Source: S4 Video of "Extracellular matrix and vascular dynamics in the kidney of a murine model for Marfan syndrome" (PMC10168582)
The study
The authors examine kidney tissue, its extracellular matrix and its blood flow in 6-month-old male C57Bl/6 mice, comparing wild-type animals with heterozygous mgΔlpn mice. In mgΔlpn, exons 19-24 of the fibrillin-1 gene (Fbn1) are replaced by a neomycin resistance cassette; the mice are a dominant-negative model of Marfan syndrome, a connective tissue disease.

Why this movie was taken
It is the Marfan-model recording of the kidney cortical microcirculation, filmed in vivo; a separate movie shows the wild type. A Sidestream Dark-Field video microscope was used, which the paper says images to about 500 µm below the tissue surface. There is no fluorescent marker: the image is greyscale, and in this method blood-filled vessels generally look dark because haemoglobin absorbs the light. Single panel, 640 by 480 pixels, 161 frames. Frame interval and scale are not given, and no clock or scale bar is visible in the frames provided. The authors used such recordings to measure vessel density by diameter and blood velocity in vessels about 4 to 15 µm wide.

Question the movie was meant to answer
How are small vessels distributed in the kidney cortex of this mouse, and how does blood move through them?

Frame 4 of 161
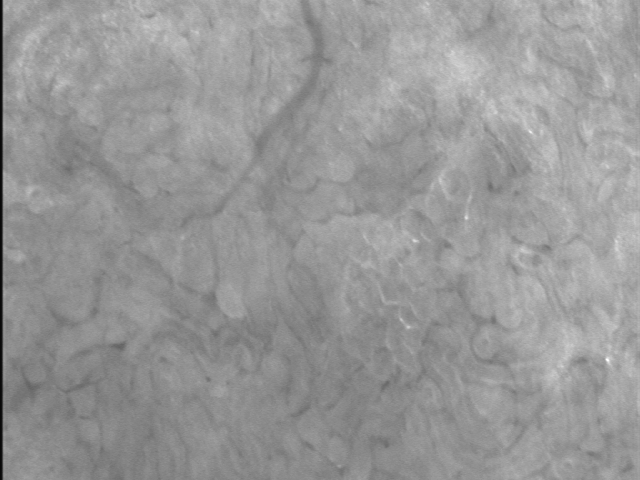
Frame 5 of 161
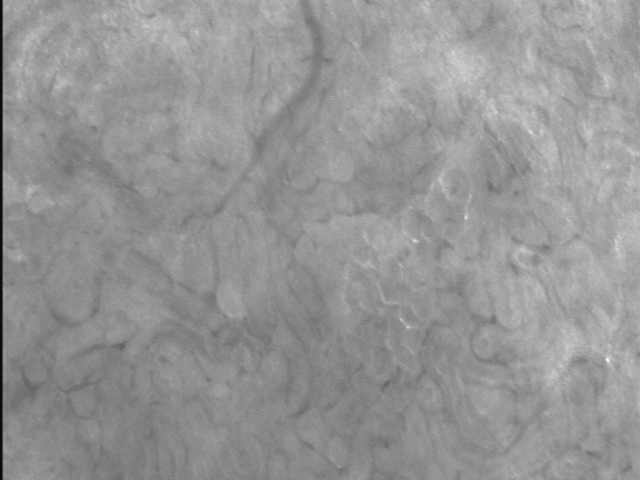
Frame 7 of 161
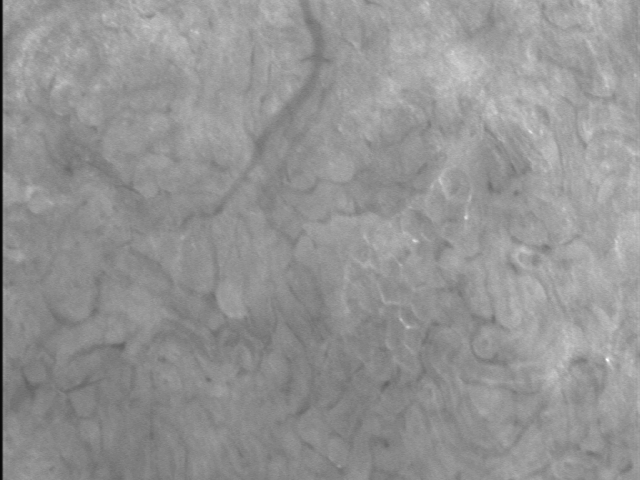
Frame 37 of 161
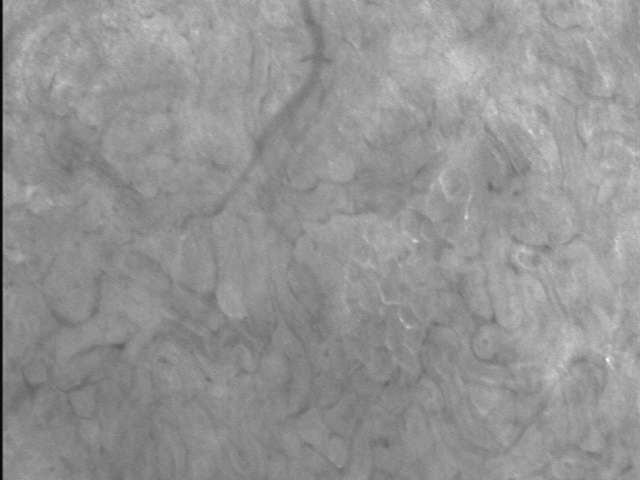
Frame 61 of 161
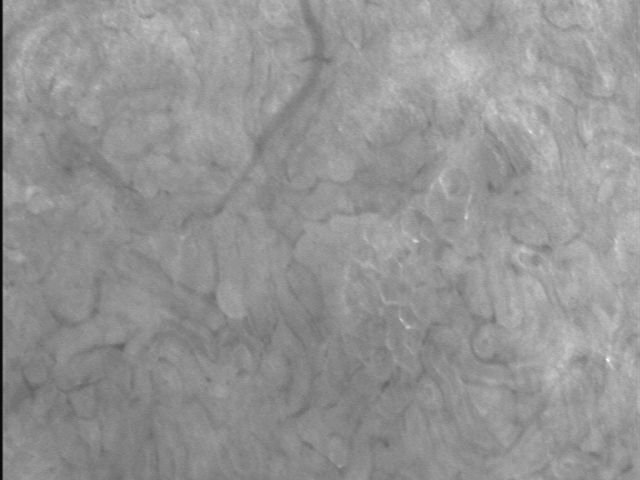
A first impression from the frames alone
A vessel cluster loses darkness in a step and does not recover. Seen: the dark line in the profile fades and a paler line appears beside it from about frame 37-38 in the kymograph. The notes put most of the change before about frame 50, and it lasts to frame 161. Along the kymograph line the borders of neighbouring bands keep their places, which favours lost red cells over a bulk shift. The tissue beneath pales first. Inference: red cells may have been diverted from a connected group of vessels, possibly a tuft, although mouse glomeruli usually lie deeper. Weak point: a bright spot at the edge shifts slightly, so local tilt or depth change remains open.

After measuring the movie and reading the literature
A small patch of kidney suddenly turns paler
In one recording of a living Marfan-model mouse kidney, one rounded patch about 50 micrometres wide turned paler within about half a second and stayed pale, after paling had begun in the tissue below it; whether this was vessels losing red cells, a kidney tubule filling with clear fluid, or a small change in depth was not tested and cannot be told from this film.

The deciding tests - labelled plasma and red cells, a filtered dye, a depth series - cannot be run on these files, so the cause is open. What is seen is one event, in 1 of 1 Marfan-model movie and 0 of 1 wild-type movie, the latter a weak control.

A rounded profile about 50 um wide near the right edge of the kidney surface pales over frames 37-50 and stays pale to the end. S4 Fig gives 33 ms per frame, so the main rise takes about 0.4 s. It is the strongest coarse change in the movie, +3.97 grey against a field spread of 0.40.

The tissue beneath does pale first: 16 of 23 brightening blocks below the profile begin before frame 36, against 1 of 23 within it. Seven lower blocks are later, so this is not one clean front.

The reader's reading is that red cells left a connected group of vessels. Some evidence agrees: dark cores rise by 6-7 grey and darker pixels change more. Some does not. The pale interior gains more than the vessels, which stay clearly dark; below, a pale triangle gains 8.3 while its bordering dark vessel gains 2.6, and change there follows final brightness rather than initial darkness. A tuft feeding that network should pale first, not last.

The worry about the bright spot was justified. It moves about 0.2 px sideways by frames 37-42 and 0.4 px by the end, and 4 of 6 neighbouring sectors move outward by 0.12-0.47 px at frames 43-50. Yet the right side does not, the spot also moves slightly toward the profile in y, some movement precedes the step, and the right vessel's outer edge drifts inward. Swelling is therefore only partly supported. Shift plus blur explains just 4.7% of the brightening, so darkness was not merely moved.

I lean, narrowly, to a nephron space filling with clear fluid (37%), over red-cell loss, perhaps deep (35%), and depth or tilt (22%). Size does not separate glomerulus from tubule.

The paper plots density and velocity only, and its illustrated analysis uses frames 0-9. The nearest work I opened resolves rat tubule lumens and capillaries by the same method but follows their compression over hours. What remains new is a single sub-second, lasting local paling of unknown cause; my search was limited. It says nothing about Marfan disease.

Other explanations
1) Red-cell loss from a capillary group or tuft, about 35%; untested by any cell marker. For: dark cores pale by 6-7 grey; change quintiles run 7.0 to 3.8 from darkest to brightest, r -0.31, and independent halves give the same fine correlation (-0.38 vs -0.40), so not regression to the mean; sub-regions r -0.36 to -0.44; network-like difference map; a nominal 80 px in 30 frames is about 100 um/s at 1.2 um/px and 33 ms, near the paper's MFS 141 um/s, but no front was tracked and tubular fluid might match. Against: vessels stay clearly dark (141-144 against 174 around); early paling is not in resolved vessels; stripe-zone change is unrelated to initial darkness (r -0.11, -0.05); a tuft feeding the network should pale first. Deeper blood remains possible.
2) Local depth, tilt or tissue bulge, about 22%. For: sub-pixel movement, some preceding the step; slow paling at lower right continues to the end. Against: sharp boundary, one-sided brightening, shift+blur only 4.7%.
3) Codec, flicker or duplicate-frame artefact, <5%: gradual, local, lasts >100 frames.
Size does not separate tuft from tubule: footprint 1464 px above 3 grey, about 2,200 um2; section glomerular area WT 1423, MFS 682 um2.

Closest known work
Nearest opened: PMC4796227 (read; shares author Koh). Same: dark-field video of renal cortex resolving convoluted tubules with lumen and peritubular vessels, and their changing calibre. Differs: rat sepsis, hours, lumens and vessels compressed. Left as new: one sub-second, lasting, local paling, cause unknown.
PMC12128961 (passages): mouse peritubular perfusion defects and slowed red cells after cisplatin, over hours to days.
PMC4056525 (passages): dark-field velocities in rat cortical capillaries; no paling patch in those passages.
PMC10713540 (passages): nephron flow oscillations near 0.10 and 0.033 Hz; much slower, though a 5 s movie could catch one edge.
PMC8210690 (passages): dye transit along mouse proximal tubule; no sudden opening.
PMC3224481 (abstract only): intermittent- and stopped-flow capillaries beside perfused ones; the known kind if red cells were lost.

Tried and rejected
Rigid shift plus defocus: 4.7% explained. First radial test: +0.147 px outward against sd 0.025 at random centres, recovering 0.087 of a synthetic 0.1 px dilation, but it included changing pixels; the masked version with a brightness-only control is weaker and patchy, and was not run on WT. Lag-1 texture correlation for flow direction: r <=0.12 in this region, mostly at or near the search limit; blocks elsewhere reached 0.3, also often at the limit; not usable. Texture variance in the profile unchanged (1.05 to 1.04), no positive control, so silent on halted flow. WT vessel events too ambiguous to calibrate the red-cell test. Four blocks right of the strands gave negative fitted steps with slow, broad fits; not interpreted. A check returned nothing and was rerun as a check.

